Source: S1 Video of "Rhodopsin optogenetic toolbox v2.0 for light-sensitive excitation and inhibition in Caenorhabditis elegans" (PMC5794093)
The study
The authors express known and newly engineered light-sensitive rhodopsins in C. elegans, mostly in body-wall muscle, and compare how light acts on the animals through each one, using video of behaviour and electrical recordings.

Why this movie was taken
It is a representative recording from the behavioural assay, covering the time before and during the light stimulus. The animal carries the triple-mutant channelrhodopsin-2 ChR2(C128S;L132C;H134R), a light-gated cation channel fused to YFP, in body-wall muscle. Assay animals were young adult hermaphrodites grown with the cofactor all-trans retinal and filmed moving freely on unseeded agar plates at 10x magnification. Single panel; the worm is dark on a red background (probably red-filtered transmitted light), and no fluorescence is being measured. The assay used blue light (about 450-490 nm) for 1-5 s; the exact pulse and its onset in this movie are not stated. No clock or scale bar is visible; many frames are duplicates.

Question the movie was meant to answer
Does the animal's body shape, length or movement change when the stimulation light is on, and if so how?

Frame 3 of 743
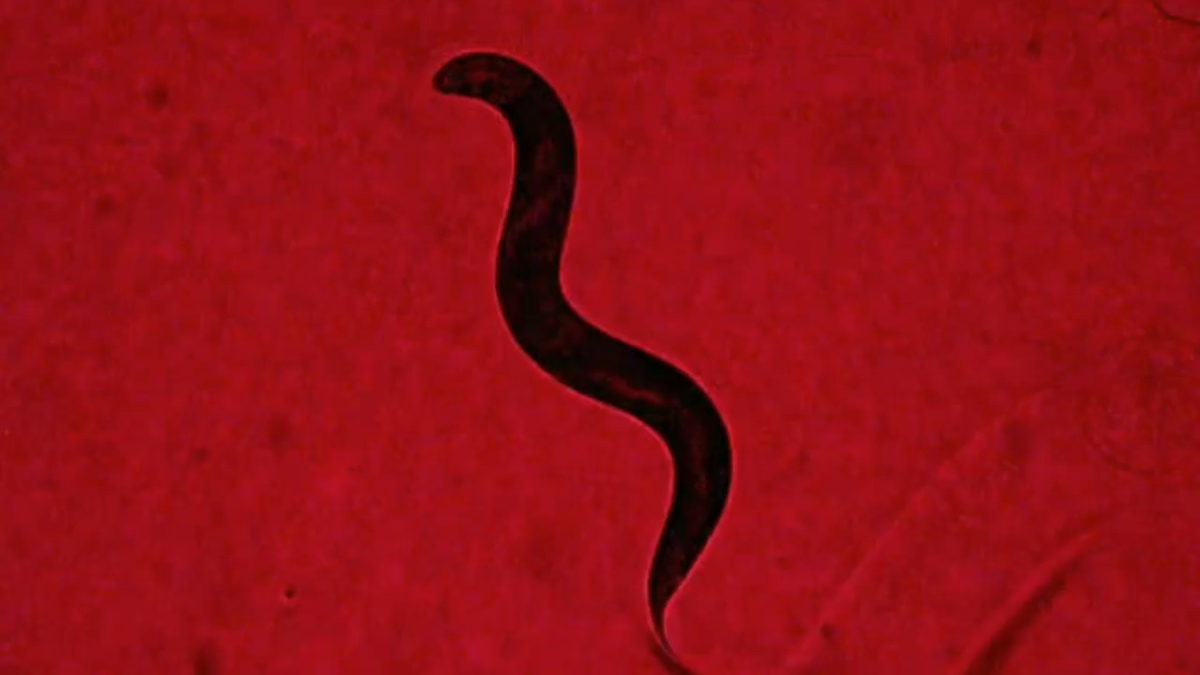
The system is an adult *C. elegans* whose body-wall muscle can be driven by light. Muscle cells in four lengthwise rows, two dorsal and two ventral, pull against the cuticle and the pressurised body. In normal crawling, cholinergic motor neurons excite muscle on one side while GABAergic neurons relax the opposite side, and this alternation travels along the body as a bending wave.

The channelrhodopsin, which needs the retinal supplied in the diet, bypasses that pattern. Blue light should open it and let cations depolarise dorsal and ventral muscle together, recruiting voltage-gated calcium channels and contraction. From other work, H134R increases current, L132C raises calcium permeability and C128S greatly slows closing, so contraction could outlast a brief pulse. If all rows contract at once, the animal should shorten and lose its travelling wave.

Here the muscles still hold a crawling posture: from the blunt, sharply turned head to the thin, tapering tail, bends alternate smoothly, implying opposite sides contract in different segments. The body is long and slender, with no sign of generalised contraction. This is probably the pre-stimulus state, since ChR2 absorbs red light poorly, but one frame cannot show whether the worm is moving or confirm that blue light is off.

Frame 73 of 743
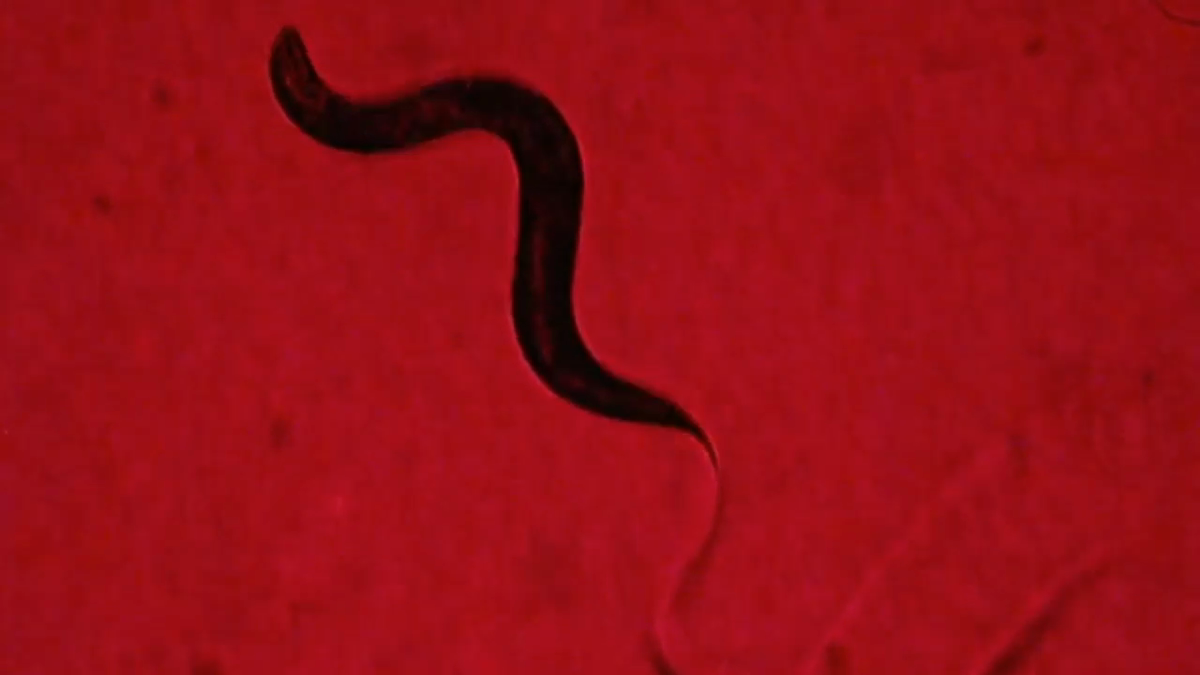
The worm is crawling forward, so its motor circuit is still alternating contraction between the dorsal and ventral muscles. The head first extends its turn toward one side, then swings to the other and curls, starting a new bend of opposite sign. Behind it, the existing bends stay almost fixed on the agar while the body slides through them, and the tail follows the same path, leaving a sinuous groove. Each bend therefore passes backward along the body about as fast as the animal advances, with little slip.

From other work, forward waves depend on B-type cholinergic motor neurons, which sense the bend in front and excite the next muscles, with GABAergic neurons relaxing the opposite side. This probably operates here, though neural activity is not visible.

The body does not visibly shorten, arguing against strong simultaneous muscle contraction. This confirms the locomotion that the first frame could not show, and fits a pre-stimulus baseline.

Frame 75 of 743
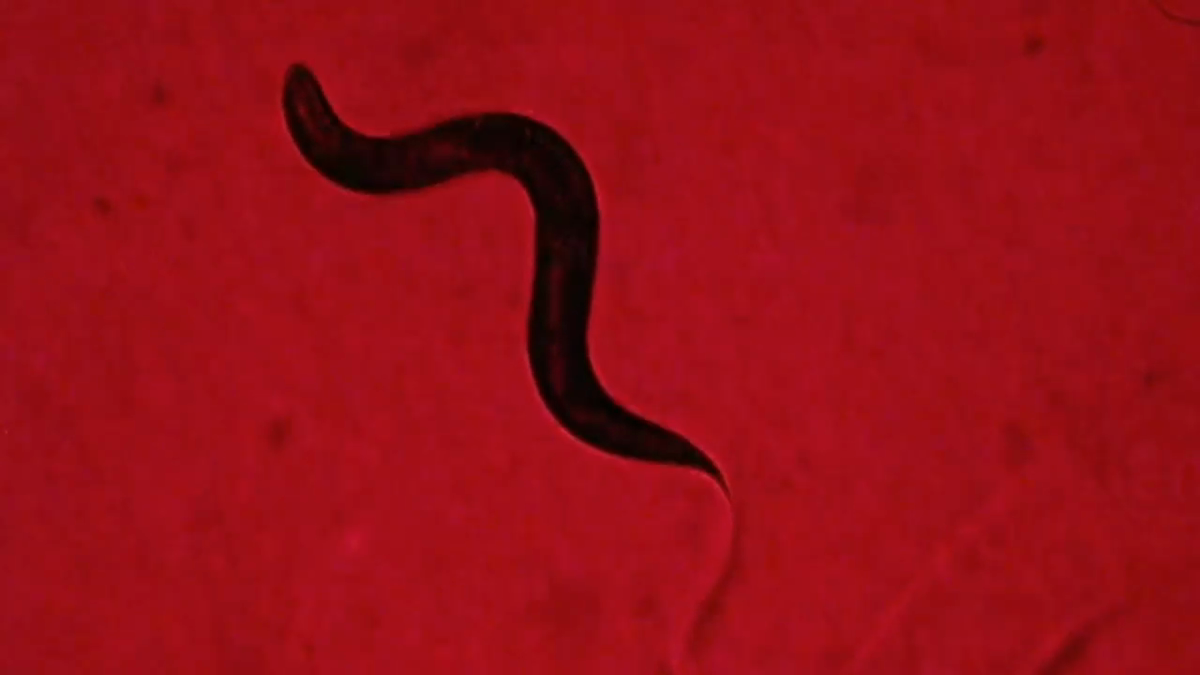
The worm keeps its crawling posture and probably creeps slightly forward over this short interval. Body-wall muscle shows no new, generalised contraction. The whole animal appears to move backward, toward its tail, but the old grooves in the agar shift in the same direction by a similar amount. This is therefore mostly the plate being moved to recentre the worm, not a reversal.

Allowing for that shift, the bends stay nearly in place on the agar. The tail tip draws a little further along its track, as expected if muscle on alternating sides is still pushing the body through its existing bends.

Body length and girth are essentially unchanged, and no segment straightens. Opposing muscle rows therefore still appear to hold different levels of tension along the body. If ChR2 were already strongly depolarising all four rows, the body should begin to shorten, so there is still no sign of a light response. The interval is too brief to exclude a stimulus that has only just begun.

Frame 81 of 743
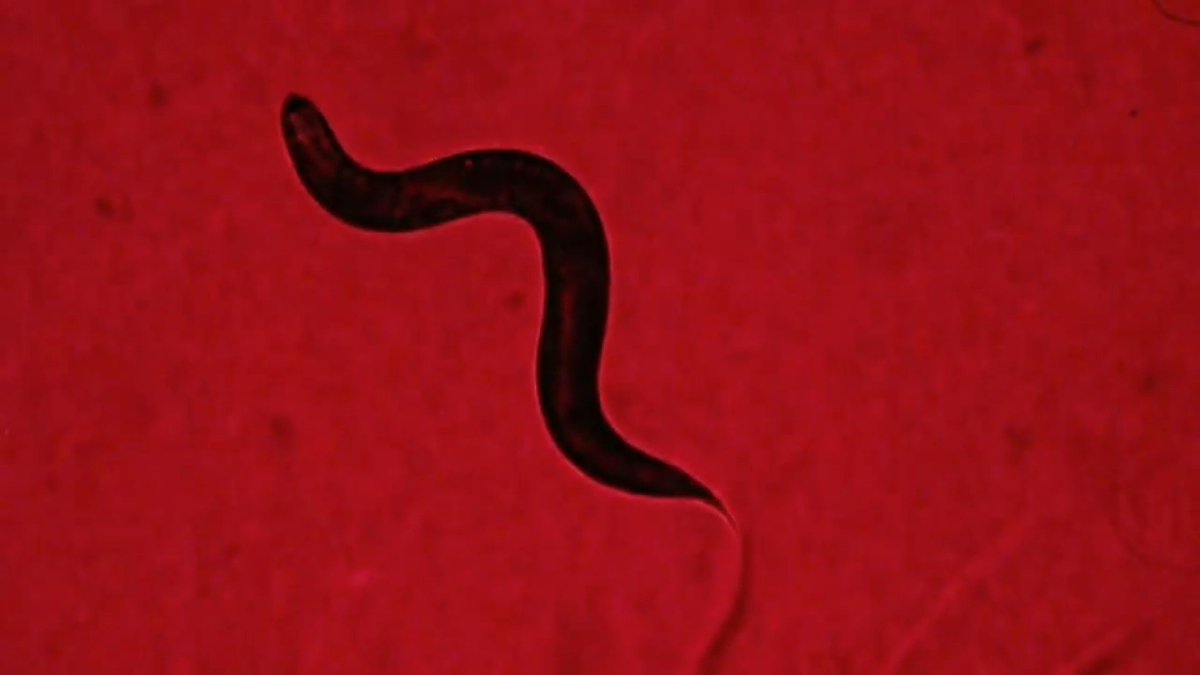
The worm keeps crawling forward slowly, with no sign that its muscle has been driven into a generalised contraction. Most of the apparent backward displacement is again shared by the tracks in the agar, so the plate is still being moved beneath the camera. Relative to those tracks, the head reaches slightly further out of its anterior bend and the tail tip probably creeps a little way along its groove. The mid-body bends barely change.

This slight advance with the posture preserved suggests that dorsal and ventral muscles still carry opposite, locally patterned tension, probably set by the motor neurons. Body length and girth show no clear change, and the bends do not flatten as they might if all four rows shortened together. The animal therefore still looks like a pre-stimulus baseline. Unchanged posture alone does not prove that blue light is off, because strong contraction would need a little time to develop after channel opening.

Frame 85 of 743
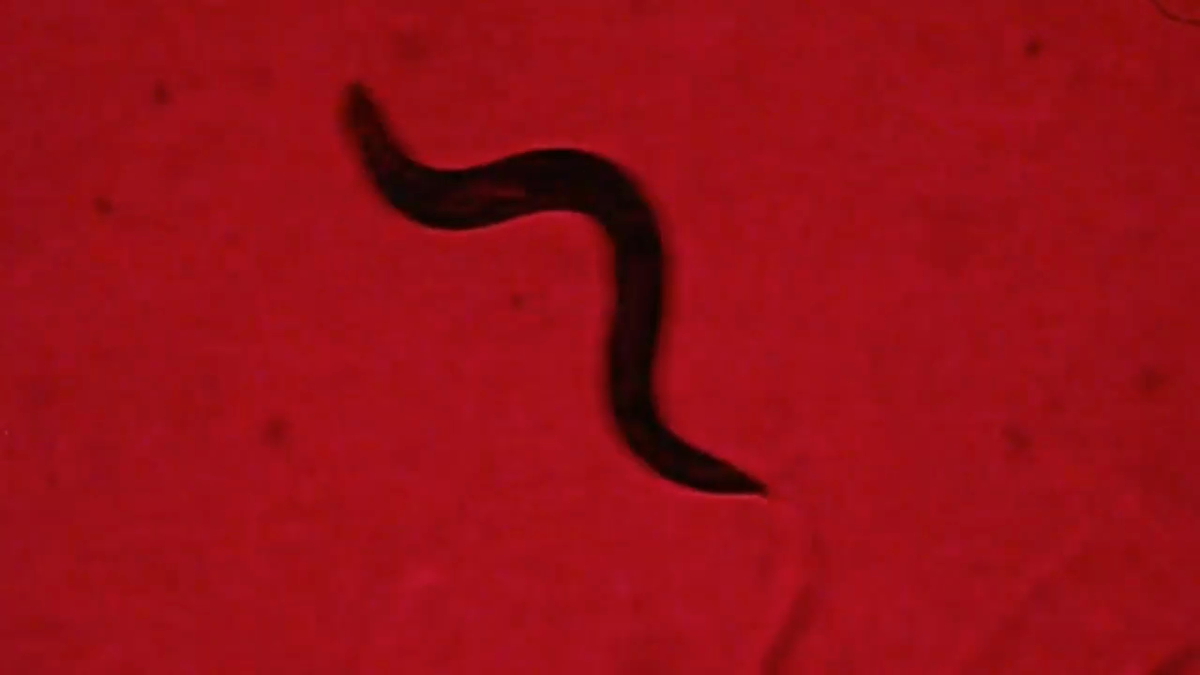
The worm probably continues its slow forward crawl, and its body-wall muscle still shows no convincing whole-body contraction. The tracks in the agar move with the animal, so most of its displacement again comes from the plate being moved. Relative to the tracks, the head gains only a little ground, while the same alternating bends remain from head to tail. Dorsal and ventral muscles therefore probably still hold opposite tension in different segments, as motor-neuron control would produce.

The trunk looks thinner where it lies across the direction of plate movement, but keeps its girth where it lies along it. Motion blur explains this better than a change in muscle tone. The fine tail tip also fades, so the slightly shorter outline is not good evidence that ChR2 has begun to shorten the animal. A very small or just-beginning contraction could be hidden here. The bends do not flatten, and nothing shows that blue light has come on.

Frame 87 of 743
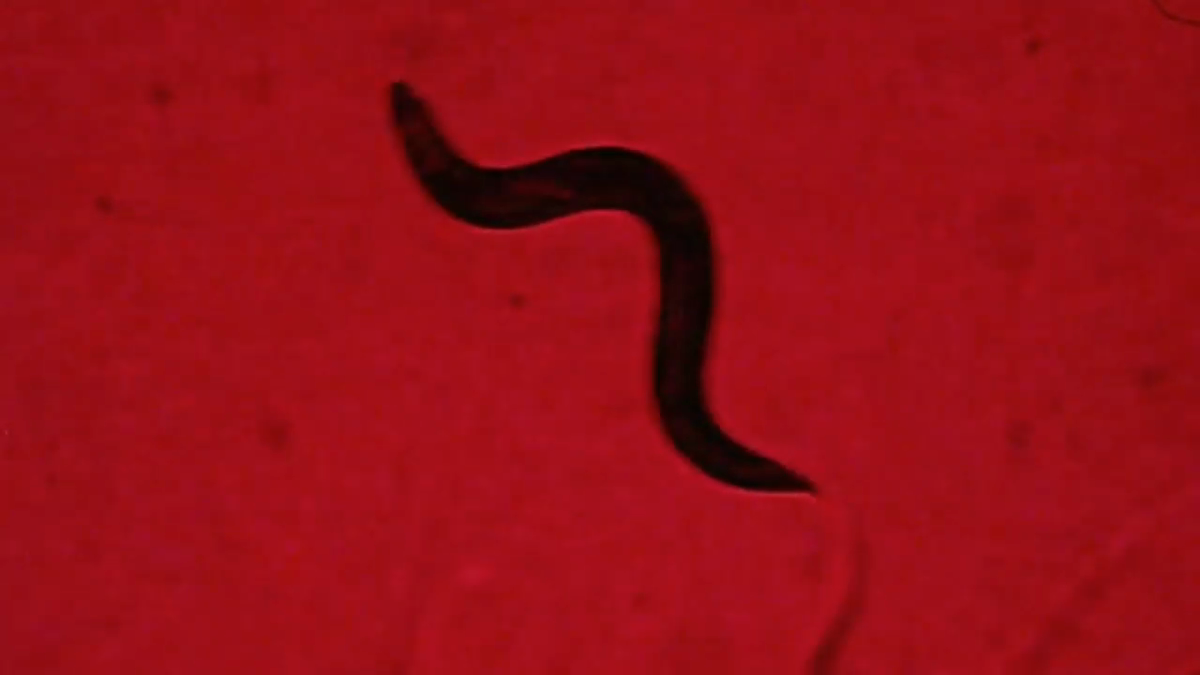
The worm's body-wall muscle keeps its pattern of alternating dorsal and ventral tension, with no sign that ChR2 has recruited all four rows. The head and the groove behind the tail move by almost the same amount, so nearly all the displacement again belongs to the plate. Relative to that groove, the animal makes no measurable advance, and every bend keeps its depth. With so short an interval, this could be slow crawling or a brief pause, and does not indicate paralysis.

The trunk regains a little of its girth as the blur begins to lessen, although it still looks thinner than in sharp views, supporting the earlier view that the thinning and slight shortening came from motion blur. Muscle contraction is a poor explanation, because a worm of nearly constant volume should thicken, not thin, as it shortens. Traced length is the same as just before, so nothing yet shows a light response, though a stimulus too recent to have moved the muscle remains possible.

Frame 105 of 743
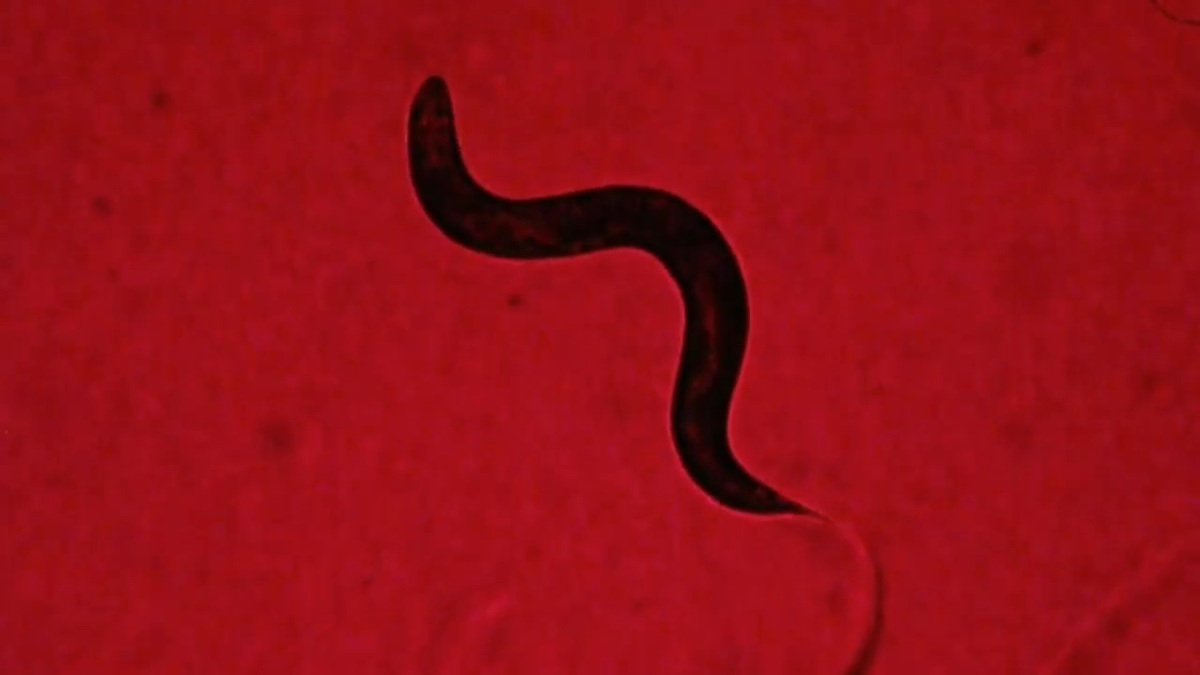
The worm is crawling slowly forward and building a new bend just behind the head, so its motor circuit is still contracting one side of the anterior body-wall muscle more than the other. The nose swings progressively toward one side and the bend behind it deepens, while the tail tip draws slightly forward in its groove. Some displacement again belongs to the plate, but the head and body also change position relative to the tracks. This makes a sustained pause unlikely.

Such one-sided head bending fits local excitation by cholinergic motor neurons, probably with GABAergic relaxation opposite, better than strong ChR2 drive of all four rows. Body length does not measurably fall, and the trunk bends persist as the body slides through them.

The trunk looks thicker than before, but this happens as the last of the blur clears, and girth then stays at its usual crawling value. A light response is still not evident.

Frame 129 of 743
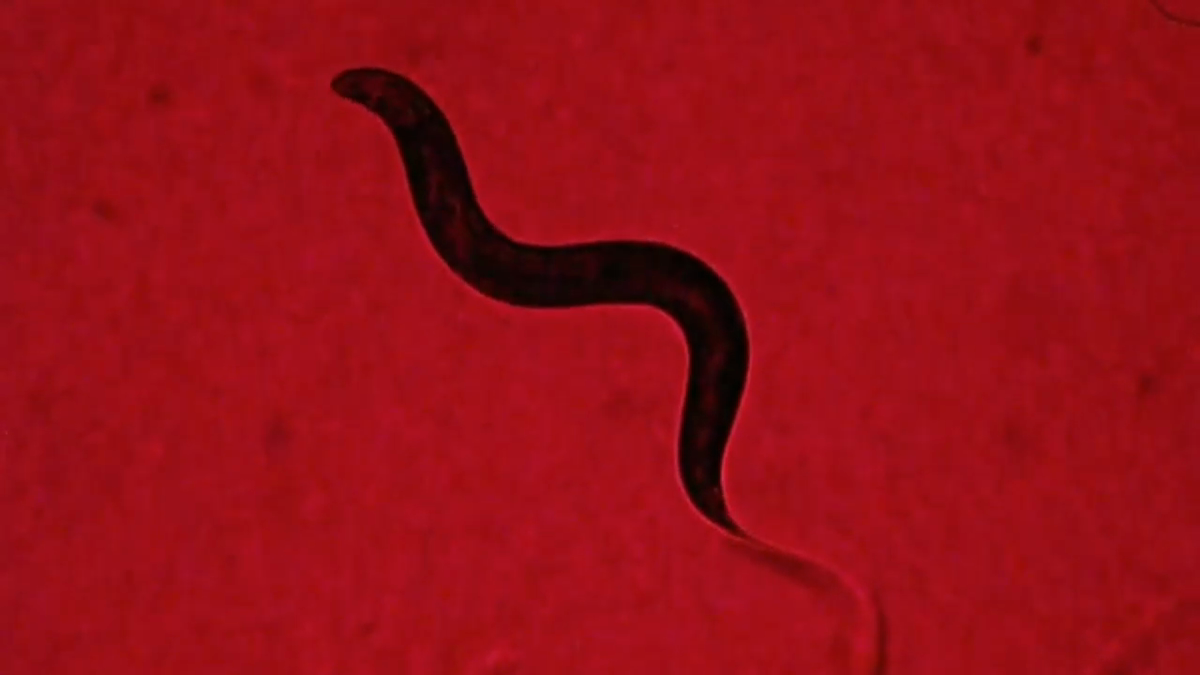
The worm's motor circuit has switched the side it contracts at the head, launching the next half-wave. The nose, which had been continuing the bend behind it, first straightens out of that curve and then hooks to the opposite side. The older bend stays nearly in place on the agar while the body slides forward through it, so that bend now lies further back along the animal. The head muscles have therefore probably relaxed on one side and shortened on the other, under head motor-neuron control.

At the rear, the last bend is running off the body. Allowing for further plate movement, the tail tip advances about an eighth of a body length along the path the body has just taken, leaving a fresh groove and showing that bending still produces thrust with little slip.

Head reversal and steady advance are hard to reconcile with strong ChR2 drive of all four muscle rows. Body length is unchanged within tracing error and girth shows no clear increase, so this still looks like baseline locomotion.

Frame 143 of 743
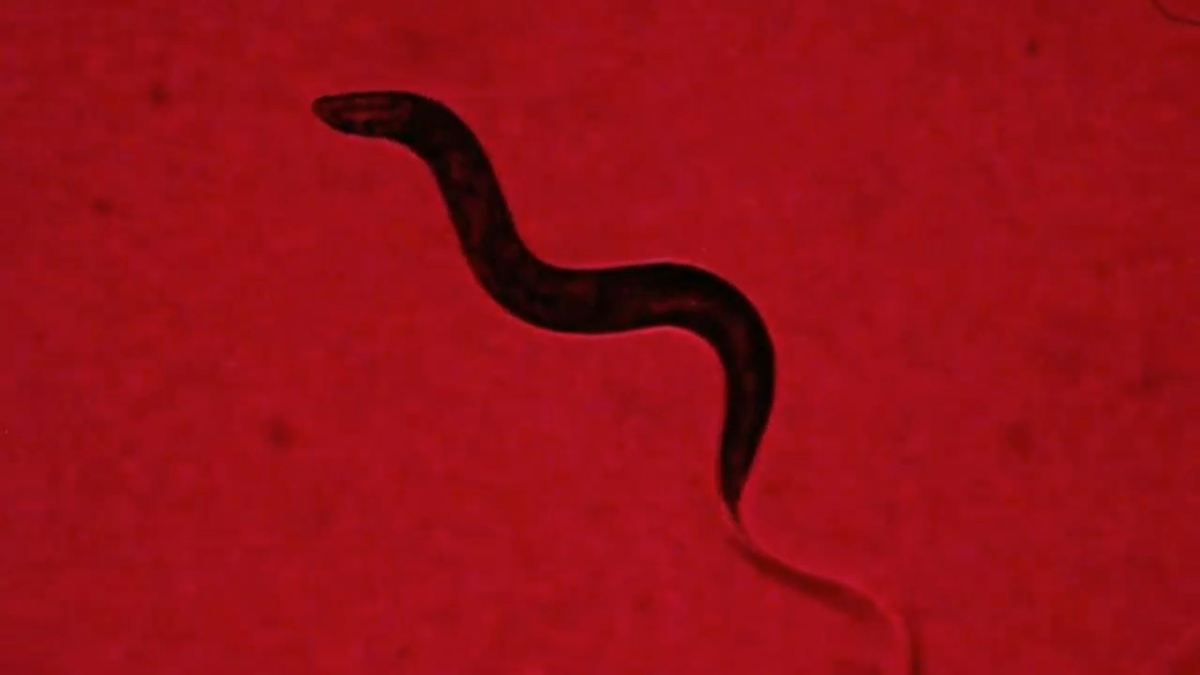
The worm is passing its new head bend backward into the neck, so its motor circuit is still propagating alternating contraction along the body-wall muscle. The nose first curls further into the turn begun earlier, then straightens forward, leaving a rounded bend just behind the head. The one-sided contraction has therefore probably moved to slightly more posterior muscle while the foremost head muscles begin to relax, perhaps before swinging the other way.

Allowing for the plate shift shown by the groove, the older bends stay nearly in place on the agar while the body slides through them. The tail tip advances by roughly 8% of body length, exposing fresh groove, and its final hook largely runs off the end.

Body length and mid-body girth stay within the range they have kept throughout the crawl, so there is neither shortening nor thickening. Together with the continued wave, this argues against strong ChR2 drive of all four muscle rows, though it cannot rule out weak activation.

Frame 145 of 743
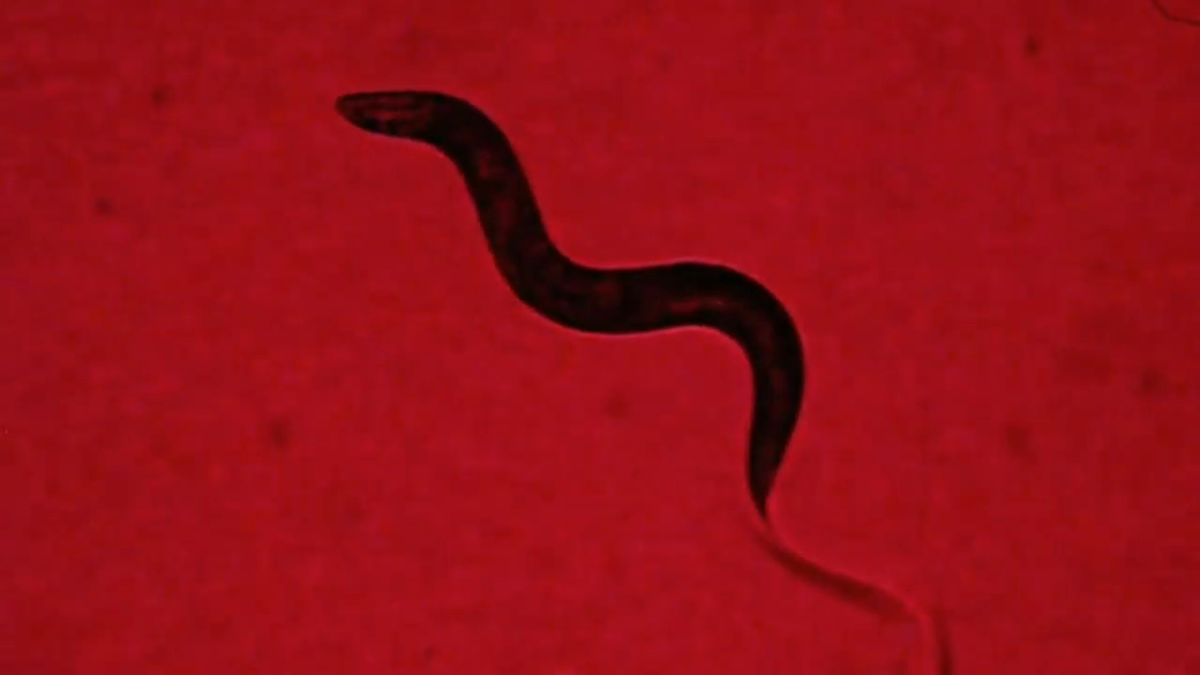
The worm's body-wall muscle keeps essentially the same alternating pattern of tension, and nothing suggests that ChR2 has recruited all four rows. The tail, the trunk bends and the groove behind the animal all shift together toward the tail, so most of this displacement is another movement of the plate, not a reversal. Relative to that groove, the nose perhaps reaches slightly further forward, while the tail makes no clear advance. The neck bend made by the last head swing keeps its shape.

This fits a very brief slice of the same forward crawl, probably still under motor-neuron control. Length and girth both stay at their crawling values, so there is no early light response to see, though weak or very recent depolarisation could still be missed.

